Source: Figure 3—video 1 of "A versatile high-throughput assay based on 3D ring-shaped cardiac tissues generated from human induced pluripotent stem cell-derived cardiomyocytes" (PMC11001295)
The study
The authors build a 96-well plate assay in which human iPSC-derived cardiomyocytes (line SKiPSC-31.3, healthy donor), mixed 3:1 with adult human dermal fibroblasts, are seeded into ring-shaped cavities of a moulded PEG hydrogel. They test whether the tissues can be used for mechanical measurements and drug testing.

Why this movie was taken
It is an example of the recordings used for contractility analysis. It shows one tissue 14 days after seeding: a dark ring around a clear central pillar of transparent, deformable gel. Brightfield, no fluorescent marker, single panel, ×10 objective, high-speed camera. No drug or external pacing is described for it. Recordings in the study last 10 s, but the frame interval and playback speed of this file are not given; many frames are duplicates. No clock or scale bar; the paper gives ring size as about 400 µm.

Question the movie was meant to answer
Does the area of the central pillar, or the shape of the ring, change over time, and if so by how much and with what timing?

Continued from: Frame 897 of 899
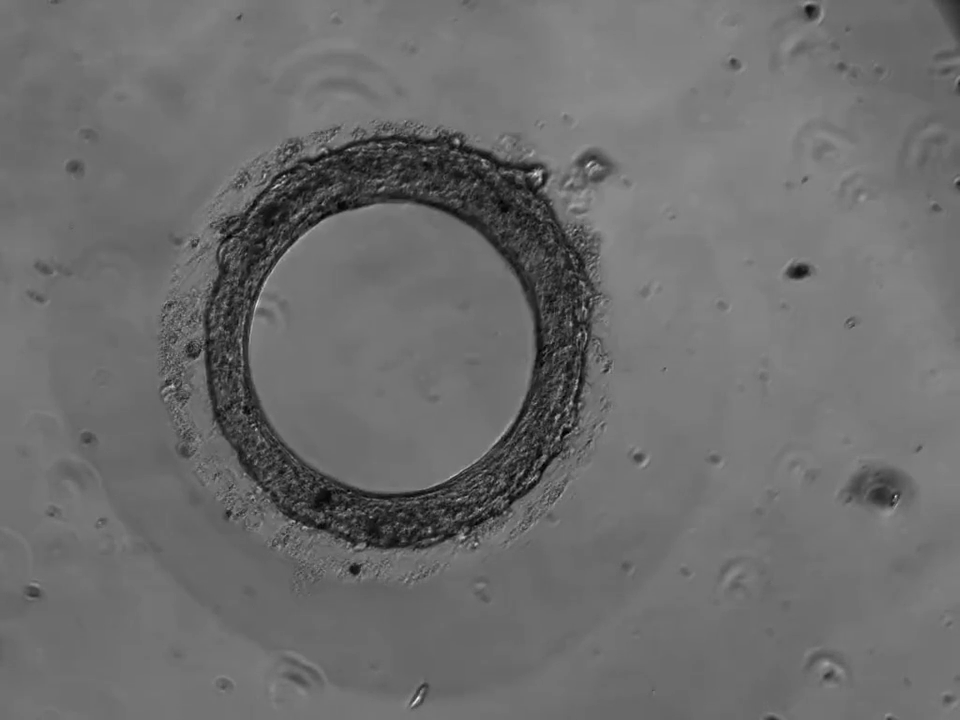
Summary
Cardiomyocytes and fibroblasts form a closed ring of heart muscle that squeezes a soft gel pillar at each beat. An action potential probably spreads through gap junctions and releases calcium, and cross-bridges then shorten the wall; as calcium falls, the compressed gel helps to re-stretch the muscle. The movie shows 20 squeezes, with peaks from about frame 7 to frame 885, and no missed or extra beats.

The mean period is about 46 frames. The ring shortens in 9–10 frames, releases most of the squeeze in 11–12, and rests for roughly half the cycle, for example from about frame 19 to 43. At peak the pillar loses about 10% of its diameter. Squeeze depth and resting outline stay constant to frame 897, so there is no visible fatigue, contracture or gel yielding. With no pacing described, the tissue probably paces itself; calcium, voltage and the pacemaker site were not seen. Wall segments move together to within half a frame and pause between beats. This argues against an excitation circling the loop, as in other hiPSC-cardiomyocyte rings, where re-entrant waves left no long rest (PMC7070090).

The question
The movie answers partly: clearly for amplitude and rhythm in frames, but not for absolute time. Pillar area falls by nearly 19% at every peak (18.5–18.8% across the 20 beats) and then recovers to within about 0.1% of its resting value. Frame 37 shows rest, frame 1 a rising squeeze (about 5% in diameter), frames 197 and 657 relaxation, and frame 897 near-complete recovery; frames 327, 513 and 885 lie close to peaks. The ring changes size but stays closed, and the pillar nearly round: about 1% longer in one direction at rest, and rounder at peak. The margin beside the thinner wall moves farther than that beside the thickest wall. If these 899 frames span exactly 10 s, the rate would be about 2 beats per second, but the file does not establish that.

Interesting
1. Relaxation is modestly slower than contraction: the middle four-fifths of the area change takes about 7.5 frames against 5.7, and a faint tail follows. Slow calcium reuptake, common in immature cardiomyocytes, or viscous drag from matrix and gel could explain it. I am fairly confident of the asymmetry, but not of its cause. Image calcium and pillar area together, then vary SERCA activity or gel stiffness.

2. Beat intervals vary from about 44.5 to 48 frames, while twitch duration stays nearly constant, so the variation lies in the pause between beats. This points to pacemaker jitter, perhaps with slight late slowing, rather than reading error; confidence is moderate, because uneven frame timing during the pauses cannot be excluded. Longer, timestamped recordings with a voltage dye, with and without pacing, would test it and could locate the pacemaker.

3. The wall hardly changes its in-plane width (within about 2%) as its circumference shortens, so its projected area falls by about 6–10%, although muscle normally conserves volume. The wall also becomes darker at each peak while the background does not, which fits thickening along the pillar's height, though tilt, sliding or focus could contribute. Confidence is moderate, because the outer edge is rough. Side-view or fast volumetric imaging of labelled cells would test this, and show whether thin segments really shorten more than thick ones.

